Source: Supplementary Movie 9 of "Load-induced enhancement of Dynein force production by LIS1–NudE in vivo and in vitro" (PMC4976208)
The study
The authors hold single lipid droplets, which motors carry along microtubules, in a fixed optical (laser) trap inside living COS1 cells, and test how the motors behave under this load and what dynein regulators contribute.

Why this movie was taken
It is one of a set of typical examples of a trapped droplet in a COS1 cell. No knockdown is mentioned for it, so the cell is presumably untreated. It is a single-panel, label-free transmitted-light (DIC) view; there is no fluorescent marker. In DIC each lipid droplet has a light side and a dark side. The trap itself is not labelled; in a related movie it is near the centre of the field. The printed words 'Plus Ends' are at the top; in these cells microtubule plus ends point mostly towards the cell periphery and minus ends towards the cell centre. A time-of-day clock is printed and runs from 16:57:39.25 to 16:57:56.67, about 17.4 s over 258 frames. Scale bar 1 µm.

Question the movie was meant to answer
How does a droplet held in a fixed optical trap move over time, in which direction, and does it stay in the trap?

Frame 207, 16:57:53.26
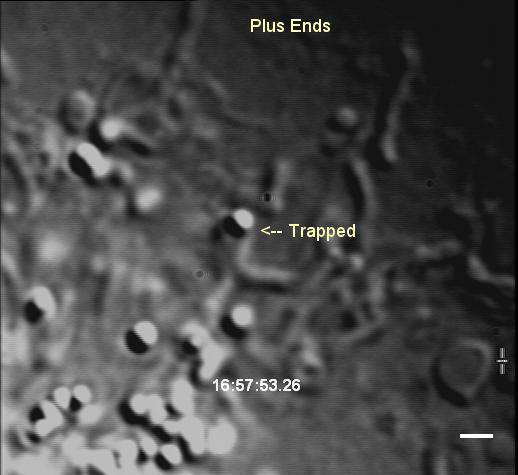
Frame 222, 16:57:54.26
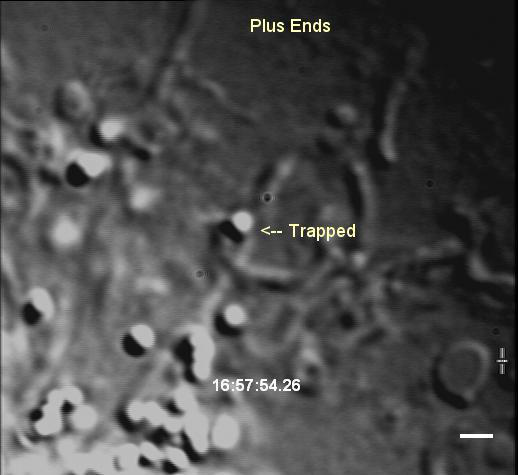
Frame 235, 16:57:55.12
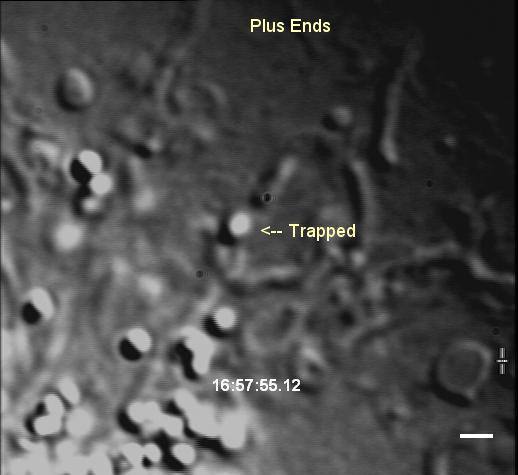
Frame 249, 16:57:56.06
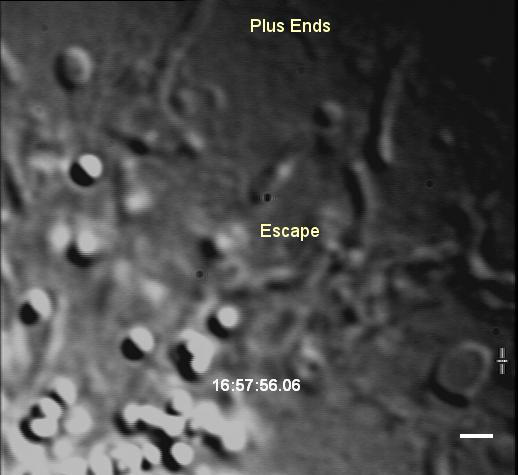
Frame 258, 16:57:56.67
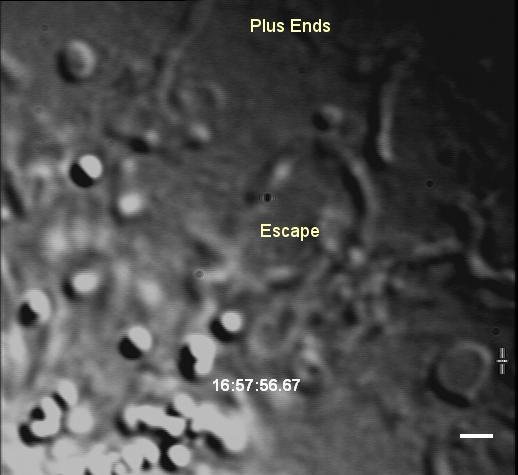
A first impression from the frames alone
Eleven quiet seconds, then escape on a single persistent inward pull with no visible failed attempt. From about frame 49 to 217 the droplet stays within a few hundredths of a micrometre of one place. It then creeps inward for about 1.5 s with a short plateau, accelerates to roughly 1.1 µm/s and leaves without falling back. Loaded motors usually pull, stall and detach repeatedly before any escape, so a long silence followed by success on the first visible pull suggests a switch. Motors may have newly bound, been released from opposition, or met a new track. The slow then fast profile fits work against a trap spring followed by passing beyond its reach. That is inference, because force is not shown and brief sub-resolution pulls could be missed.

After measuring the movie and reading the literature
Quiet wait follows a likely failed outward pull
In this one movie, a fat droplet held by a laser sat about 0.05 to 0.11 µm outward, snapped back, rested 11.5 s and then walked out inward; this most likely is a failed outward pull followed by a successful inward one, a sequence the source paper already counts.

First, the limits: this movie has no force trace, no marker of trap switch-on and no labelled motors, so cause and mechanism are untested here.

The first reader saw a trapped lipid droplet stay still for eleven seconds and then leave inward on what looked like its first pull, and suggested a switch. The quiet and the escape are real. Along the escape axis the resting spread is 8.5 nm, and the tracker recovers injected shifts of 30 nm or more. The droplet then leaves in stages: 0.1 µm in about 0.2 s, pauses near 0.12-0.14 and 0.2 µm, 0.5 µm, then 1.1-1.2 µm/s, while the surroundings do not move.

What was missed lies just before the reader's window. The droplet had been running outward, towards plus ends. After the stage jump it sat 35-63 nm outward, moved to 112 nm by frame 48, and returned in one frame while the field stayed put. That meets the authors' criterion for a failed attempt, and in Movie 3 they caption such an event '1st Try + end' and the rest 'waiting'.

The likely history, about 75%, is a failed plus-directed pull, a rest, and a successful minus-directed second attempt. The paper counts this: mean wait 10±2.5 s between attempts one and two, minus escapes after a plus failure in 13 scored droplets, and half of untreated droplets out by about 22 s. Supplementary Fig. 1d plots a similar trace.

Several measurements pull the other way. The outward offset was static in frames 29-38 and only then grew, and the outward run was already slowing before capture. So the frame-49 return could be the trap switching on or being re-aimed (about 18%). Then this would be a first-attempt escape, as seen in about 12% of 109 droplets, still ordinary. Among four untreated trap movies, clear outward snap-back appears in two and the complete sequence only in this one. Movie 8 waits about 20 s with no outward snap before its first inward excursion. So silence before a pull does not always follow a visible failure, but it is common and does not need a switch.

A 20-30 nm inward offset about one second before escape is unexplained, and pulls under 30 nm or shorter than a frame cannot be excluded. Nothing new is left beyond one more example of behaviour the paper reports.

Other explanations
(1) Snap at 48-49 is trap switch-on or fine repositioning (about 18%). For: Note 1 describes fine trap positioning after stage motion, Movie 3 has 'Trap repositioned & Laser ON', and the static 50-60 nm offset in frames 29-38 fits a droplet not yet centred. Against: 'Trapped' caption from frame 33; outward motion in 38-48 just before the return; Movie 3 snaps recur long after laser-on. Light level gave no change, but that test had no positive control. Under this rival it is a first-attempt escape, about 12% of droplets (Fig. 1d, N=109): still ordinary. (2) Special switch, released opposition or new track after pure silence (about 3%): 11.5 s is the average wait, so nothing special is needed; new track untestable without labelled microtubules. (3) Stage, focus or registration artefact (<2%): tiles 0-2 nm at both events. (4) Dragging by the adjoining tubule or organelles (about 3%): a tubule touches the droplet and it defocuses on exit. Separately, pulls under 30 nm or shorter than 67 ms during the wait are not excluded.

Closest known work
Nearest: PMC4976208 (source, opened in full sections): failed pulls, waits and minus escapes, also after a plus-end failure, in 109 trapped droplets. What is left as new: nothing beyond one more example. PMC6335402 (opened by keyword, one passage): follow-up on CDK5/NudEL in the same force adaptation. PMC5954897 (opened by keyword): phagosomes in vitro show single-direction stalls separated by inactive periods at trap centre, motors thought detached; same logic, different cargo, not in cells. PMC10662051 (abstract only): reversals and pauses of vesicles without regulators.

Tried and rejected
Lobe centroids: apparent 100 nm wander came from the dark lobe merging with neighbouring structure; template and bright-lobe tracks with injected shifts used instead. Single neighbour structures as drift references moved on their own; tile medians used. Light level as a trap-on marker: no change, no positive control, so undecided. First Movie 10 track locked on a tubule edge; bright-lobe template used. 'Slowing at capture proves the trap was on' was dropped, since speed was already falling. Scale for Movies 10 and 16 was assumed to be 33 px/µm.

